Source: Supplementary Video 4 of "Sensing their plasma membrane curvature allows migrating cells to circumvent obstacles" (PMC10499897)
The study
The authors use immune-like human HL-60 cells, differentiated with DMSO into a motile, neutrophil-like state (dHL-60), and ask whether the shape of the plasma membrane influences how cells migrate. They focus on Snx33, a BAR domain protein, and compare wild-type with Snx33 knockout cells.

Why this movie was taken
It is the wild-type (wt) example for measurements of cell shape and leading edge; a companion movie shows a knockout cell. Cells were plated on fibronectin-coated glass and stimulated with the chemoattractant fMLP. Top: TIRFM, which images the membrane close to the glass, of the membrane marker mCherry-CAAX, apparently in inverted grey (darker = more signal). Bottom: the segmented leading edge in black, computed from the difference between consecutive cell masks, keeping only clusters that contain WAVE2 signal (WAVE2 is not shown). Printed clock 0 to 55 s, 12 frames, about 5 s apart. Scale bar 10 µm.

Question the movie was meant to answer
How do the outline of a migrating wild-type cell and the size, shape and position of its segmented leading edge behave over time?

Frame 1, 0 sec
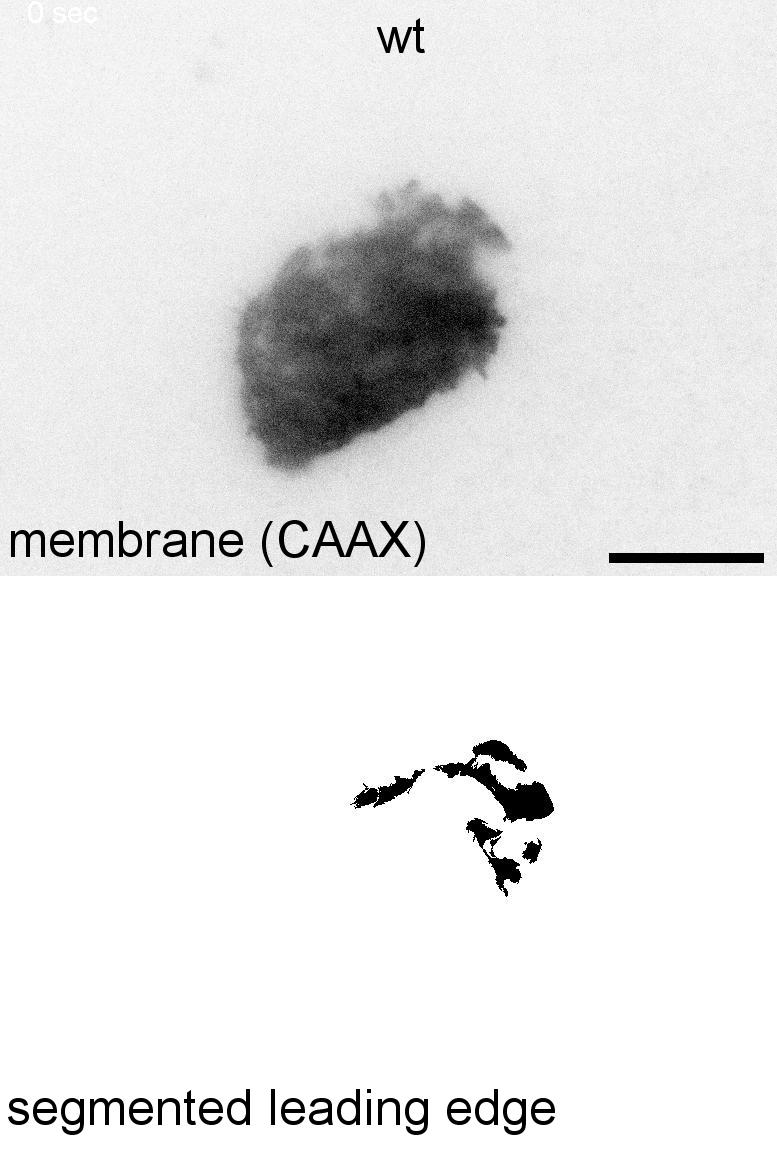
This is a neutrophil-like dHL-60 cell crawling on fibronectin, with fMLP activating its chemoattractant receptors. In such cells, Rac signalling at the front is known to activate the WAVE complex, which drives Arp2/3 to build branched actin that pushes the membrane out as a thin lamellipodium, while myosin II contracts the sides and rear. BAR domain proteins such as Snx33 bind curved membrane and could link the cell's surface shape to where WAVE2 acts. This wild-type cell sets the baseline for asking whether losing Snx33 alters the leading edge.

The cell is already spread and polarised, roughly 20 µm long. One end carries a ragged, lobed margin with fainter CAAX signal, probably a thin, ruffling lamellipodium only partly in close contact with the glass. The main body has denser signal and a smoother, straighter flank, consistent with closer apposition or more membrane near the glass.

The segmented leading edge lies along this lobed end as a broken arc with several separate patches, so protrusion is biased to one side but not one continuous front. Some patches lie just beyond the present outline, suggesting the mask marks ground gained by the next frame. A single frame cannot show whether this front will persist.

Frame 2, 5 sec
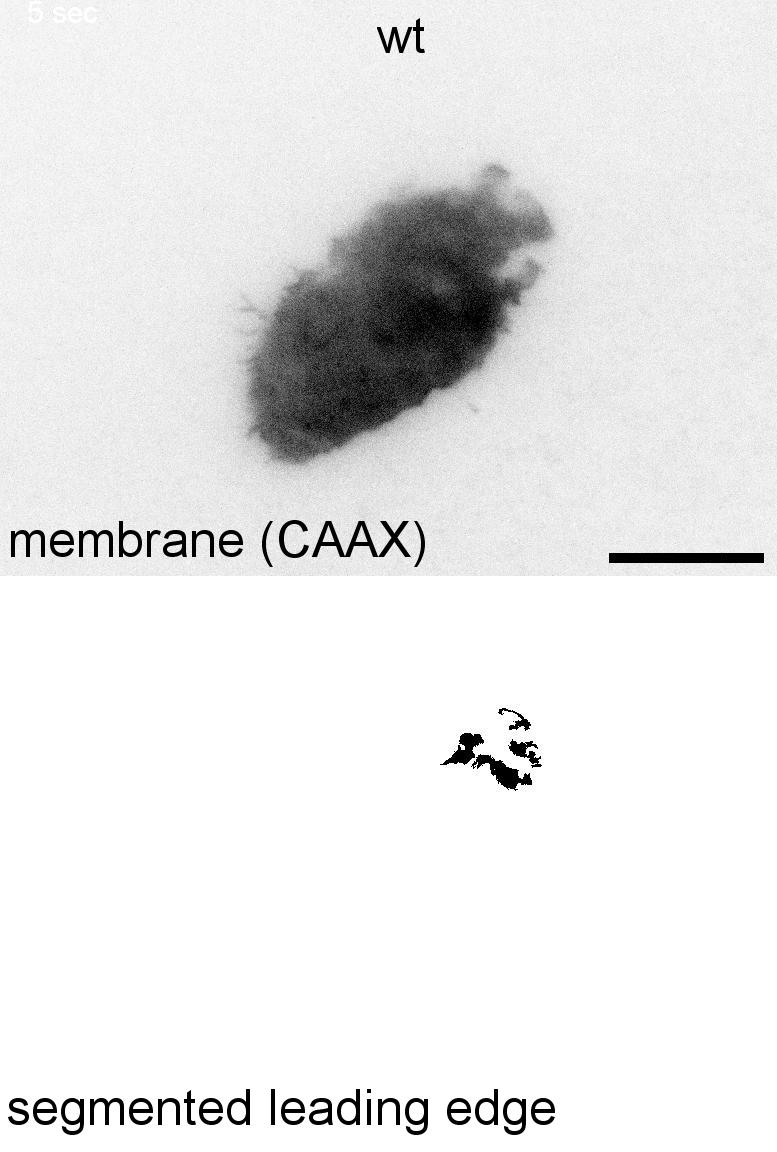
The cell pushes its lobed front forward while withdrawing its opposite side, so it moves and becomes a narrower oval. The largest front lobe gains roughly 2 to 3 µm in 5 s, a fast local burst probably driven by WAVE-Arp2/3 actin assembly, although membrane settling onto the glass would also register as gain in TIRFM. The side away from the front pulls in and leaves fine strands, probably retraction fibres still held on fibronectin, consistent with myosin-driven contraction. The rearmost tip moves much less.

The new lobes occupy the patches segmented at 0 sec, supporting the idea that the mask looks one frame ahead. The current mask is smaller and clustered at the front tip, and its flank patches are gone. Some patches lie in pale gaps between lobes, so the next gain is partly infilling. The front keeps its direction while its active area narrows, but one interval cannot separate focusing from a brief pause.

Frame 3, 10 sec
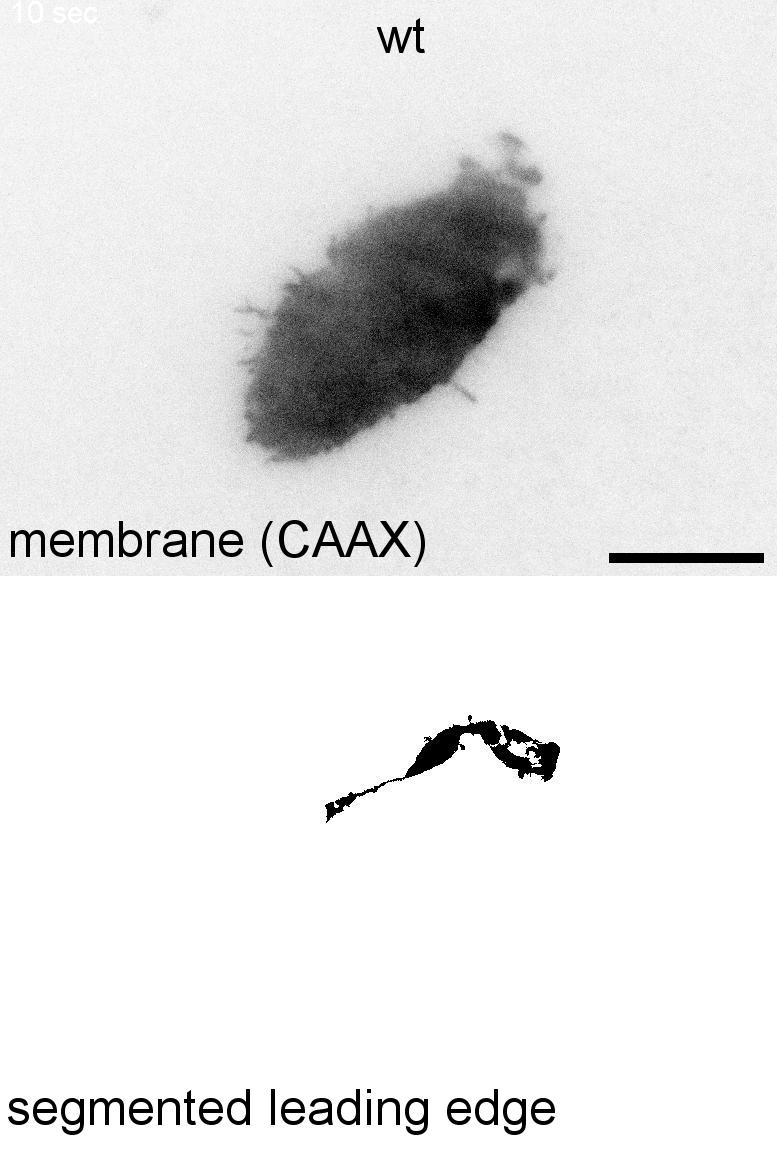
The cell consolidates its front more than it extends it: the pale gaps between lobes have largely filled with membrane signal, while small islands of membrane now appear about 2 µm ahead. These islands are probably parts of a ruffling lamellipodium touching the glass, joined to the body by membrane lifted beyond TIRF's reach. The largest former lobe draws back by about half a micrometre at its edge, so it either retracted slightly or lifted. The smooth flank draws inward by up to about 1 µm along its middle and exposes more of a thin strand, probably a retraction fibre. The rear tip again barely moves, so the cell stays elongated.

The look-ahead reading holds only in part here. About half of the area segmented at 5 sec has become membrane, and the cell also gains ground outside it, especially in the gap beside the smooth flank. The mask therefore marks where some gain comes, not all of it. The current mask is about twice as large, a nearly continuous band across the front that tapers back along the flank opposite the smooth one. The earlier narrowing was therefore a brief lull, not lasting focusing. WAVE2-associated protrusion is about to broaden on one side, probably as neighbouring actin-assembly zones merge.

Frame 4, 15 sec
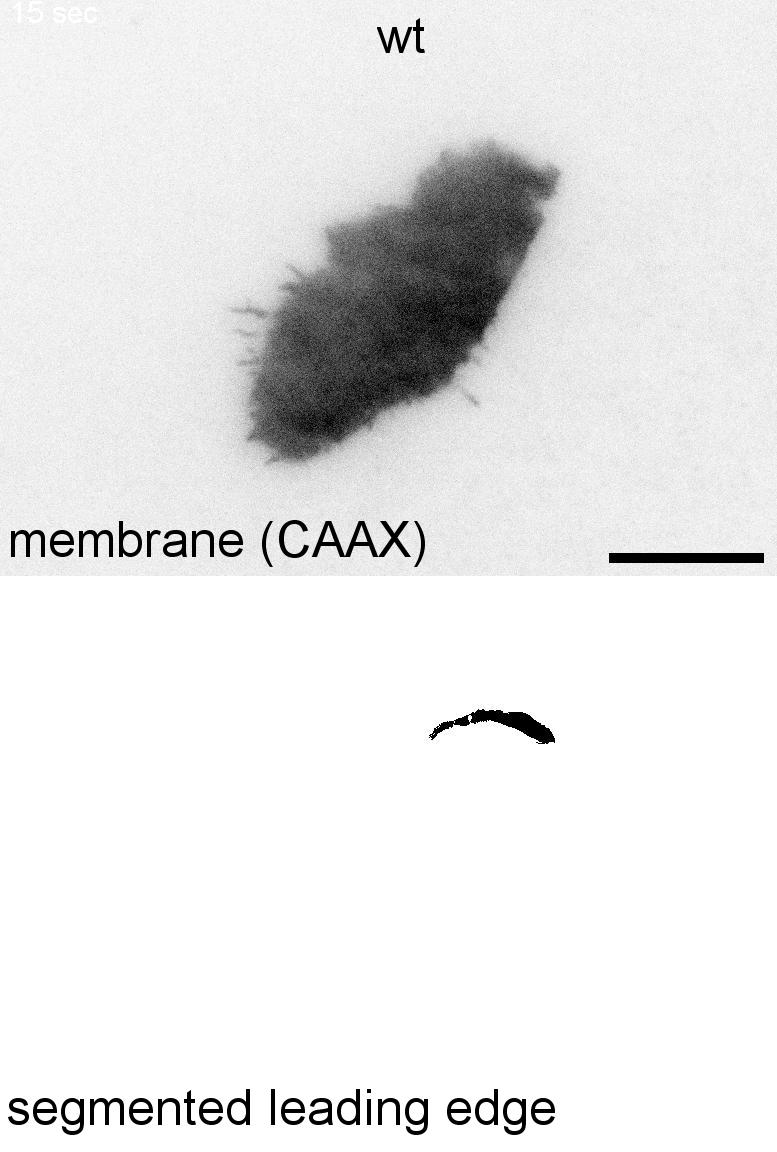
The cell turns its patchy front into one continuous, lobed lamellipodium. Membrane signal now joins the nearer island to the body, while the farthest island has vanished from the glass. The front shoulder on the side opposite the smooth flank advances nearly 2 µm. The nearer island was therefore probably a contact point of a front already partly extended, so some of the gain may be membrane settling onto the glass, with Arp2/3-driven growth adding the rest. The farthest contact did not hold: it probably belonged to a ruffle that lifted or withdrew before it could adhere. A smaller bulge also fills out farther back on the lobed side, where the 10 sec mask predicted it.

The smooth flank draws in by up to 2 µm and straightens near the front. The opposite rear margin keeps its fine strands, probably retraction fibres. The rear tip hardly moves, so the cell lengthens slightly, by less than 1 µm.

The current mask shrinks to a thin, almost unbroken crescent across the tip, about 8 µm wide, and its flank extension is gone. The broad advance was therefore a burst; the next gain is smaller but more coherent, and the front still points the same way.

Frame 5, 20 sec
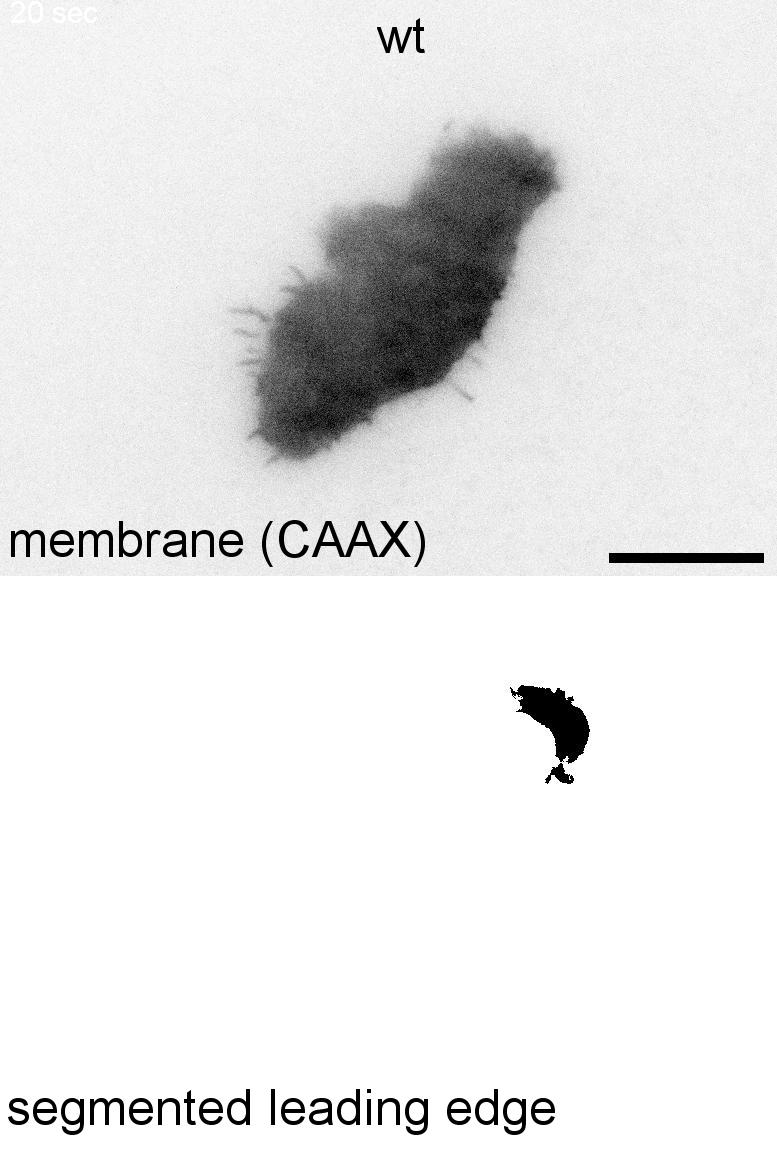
The cell makes only a modest gain at its front while narrowing the body just behind it. The tip advances roughly 1 µm, filling the thin crescent segmented at 15 sec. The bulge farther back on the lobed side also spreads by up to about 0.7 µm, although the mask left it out, so either WAVE2 there was too weak to pass the filter or membrane merely settled onto the glass. The smooth flank pulls in by up to about 1 µm behind the tip, shaping a neck below a broader head. Local myosin-driven contraction probably contributes, although membrane lifting off the glass would look similar. The fine strands along the rear margins stay almost fixed, supporting the idea that they are retraction fibres anchored to fibronectin, and the rear tip still hardly moves.

The current mask changes more than the outline. It thickens to about 2.4 µm, leaves the lobed side and wraps around the shoulder toward the smooth flank, with a small patch near the freshly drawn-in neck. The next WAVE2-associated gain is therefore shifting sideways within the existing front, probably as actin assembly strengthens on that shoulder. This may begin a turn, but one mask cannot show whether the shift will last.

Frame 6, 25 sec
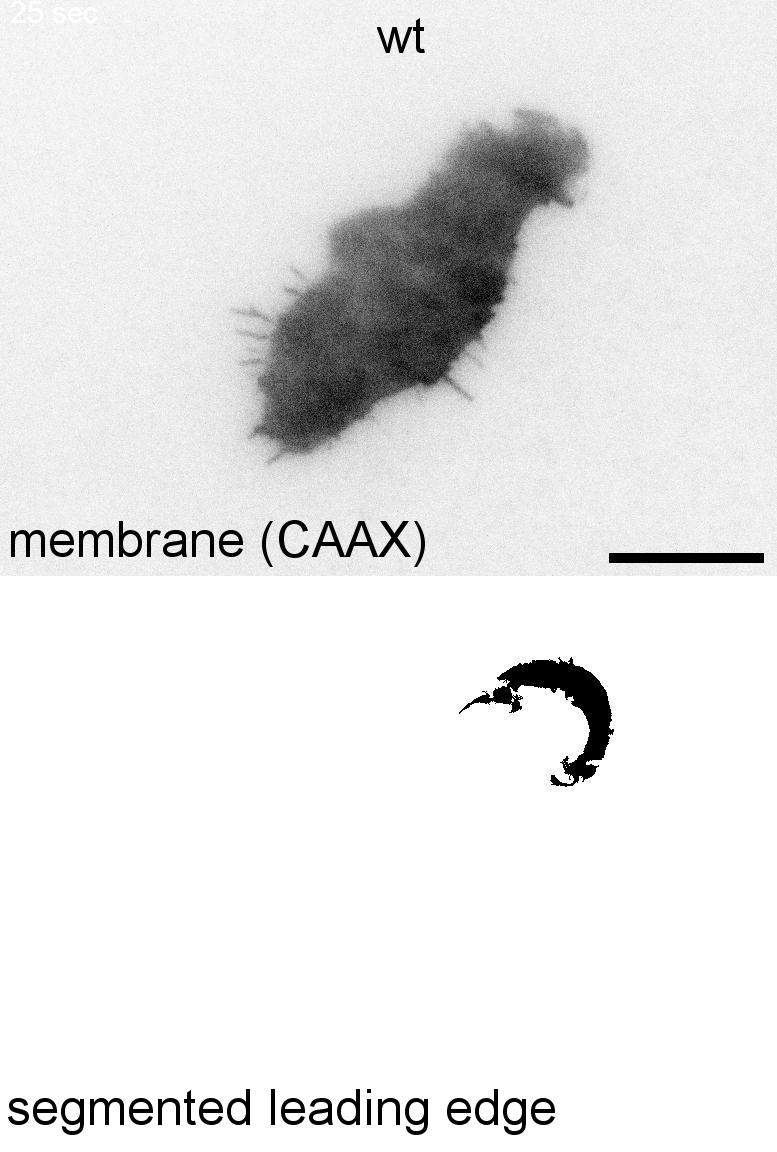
The cell throws out a broad new lamellipodium on the shoulder beside the smooth flank, as the 20 sec mask predicted. That shoulder advances about 2 µm and the top of the front about 1 µm, so the head flares beyond the drawn-in neck and ends in a small hooked corner. The new rim has fainter CAAX signal than the body, probably because this freshly extended membrane is not yet closely apposed to the glass. The side lobe and rear tip barely move, so advance at the front mainly stretches the cell. The rear fibres stay in place, still probably anchored to fibronectin.

The current mask becomes a longer, almost continuous arc, about 1.5 µm thick, capping the head from one shoulder to the other. WAVE2-associated gain is therefore spreading around the front rather than staying on one shoulder. This weakens the idea of a sustained turn and suggests that neighbouring actin-assembly zones are now advancing together.

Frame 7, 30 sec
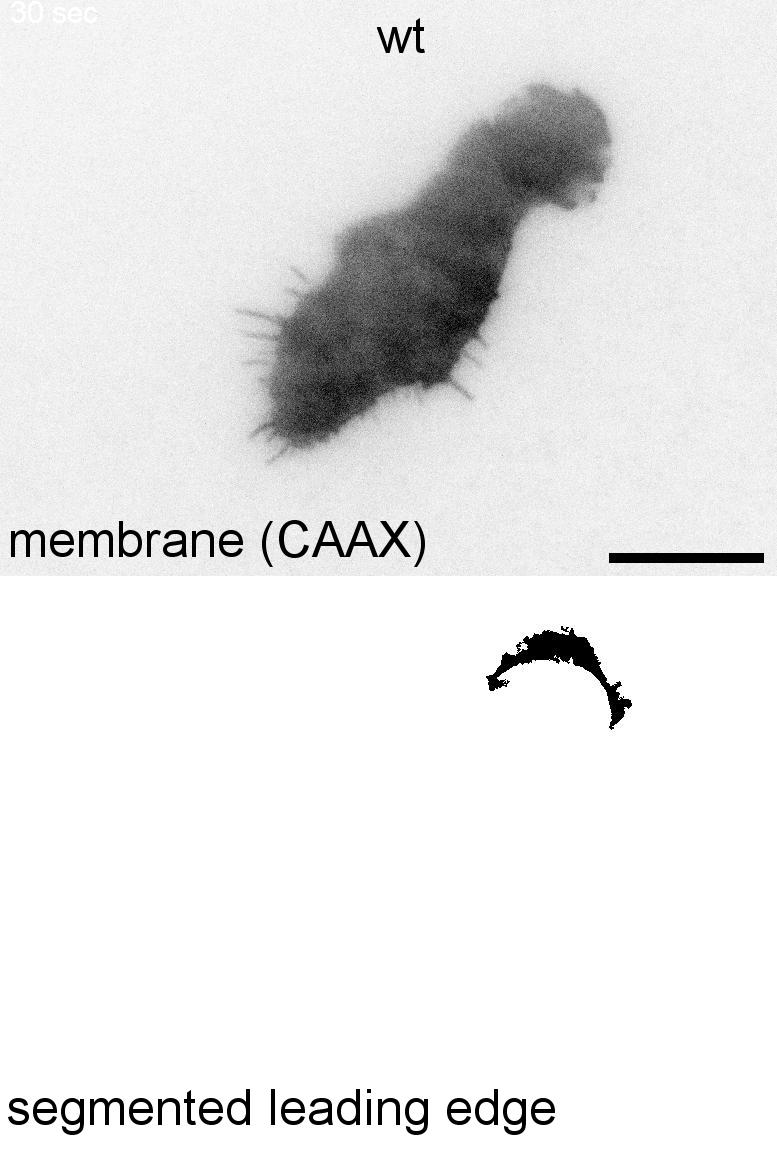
The cell extends its whole front as one smooth, rounded lamellipodium. The tip gains about 2 to 3 µm and the shoulder beside the smooth flank roughly 1 to 2 µm, out to about the limit of the 25 sec mask. The hooked corner fills out into a blunt, ragged edge with pale gaps, probably where ruffling membrane is not fully on the glass. The more even outline fits neighbouring Arp2/3-driven zones pushing together.

Behind the neck, the old side lobe flattens and the rear margins draw in by up to about 1 µm, exposing longer fibres whose outer ends stay put. This strengthens the retraction-fibre reading and suggests rear contraction. The rearmost tip still lags, so the cell stretches to roughly 30 µm.

The current mask shrinks to a crescent, about 2 µm thick at the tip and thin on the shoulder, and it no longer reaches the hooked corner. WAVE2-associated gain is refocusing on the cell's long axis, further evidence against a sustained turn.

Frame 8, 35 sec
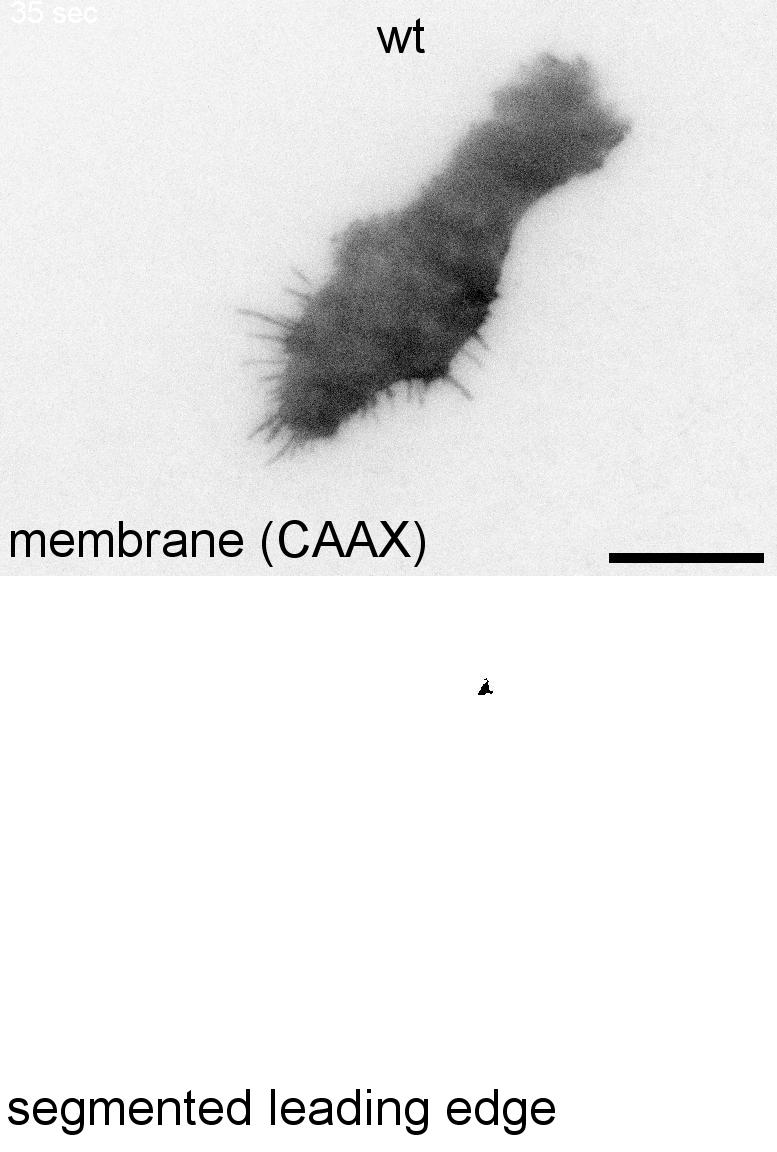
The cell completes another burst of protrusion and then appears about to stall. The tip advances nearly 2 µm and the shoulder on the lobed side about 1.5 µm, filling most of the crescent segmented at 30 sec. The shoulder beside the smooth flank gains only about 0.5 to 1 µm, and unevenly. The hooked corner below it pulls back by about 2 µm, or lifts off the glass, so the rounded head becomes angular and ragged. Probably the front is no longer pushing evenly, with branched actin assembly persisting in some stretches of margin while others collapse or ruffle upward.

The rear margins draw in by about half a micrometre, lengthening fibres whose outer ends stay fixed, consistent with continued contraction against fibronectin-held anchors.

The current mask collapses to one patch about 1 µm across, at the base of the head opposite the smooth flank. Almost no WAVE2-associated gain is therefore expected next. This could be a true pause or membrane leaving TIRF range; gain lacking WAVE2 would also be excluded. The refocusing inferred at 30 sec was thus short-lived.

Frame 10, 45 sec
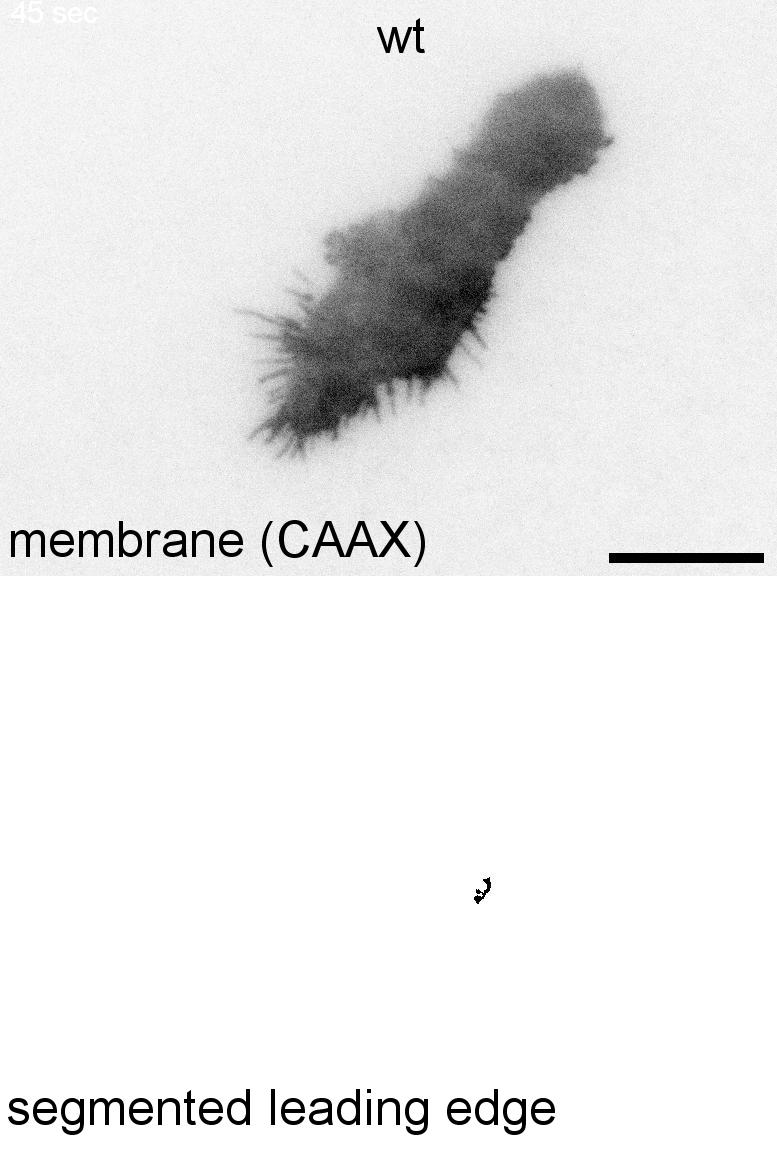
The cell stalls and partly withdraws its front, as the tiny 35 sec mask suggested. Most of this happens by 40 sec: the ragged tip and the sharp corner each pull back about 1 µm, leaving a smaller, rounder head with more even CAAX signal. By 45 sec the front has lost a little more. Branched actin assembly has probably dropped below what is needed to hold the thin margin out, though lifting of the rim would look similar.

The cell also swells sideways, mainly between 40 and 45 sec: the concave neck on the smooth flank fills out by about 0.6 µm, and the old side lobe pushes out small, rounded bumps by up to about 1 µm. Membrane or cell contents may be redistributing as the front withdraws. Rear margins draw in by only about half a micrometre as more fibres become visible, so contraction apparently outlasts protrusion but is weak.

The segmented edge leaves the old front before it shrinks. At 40 sec it is a thin strip, roughly 10 µm long, along the smooth flank from the head past the neck, and part of that strip is filled by 45 sec. The current mask is a small, broken patch farther back on the same flank, beside the retraction fibres. It contains WAVE2 signal by definition, but probably marks a minor local gain rather than a new front.

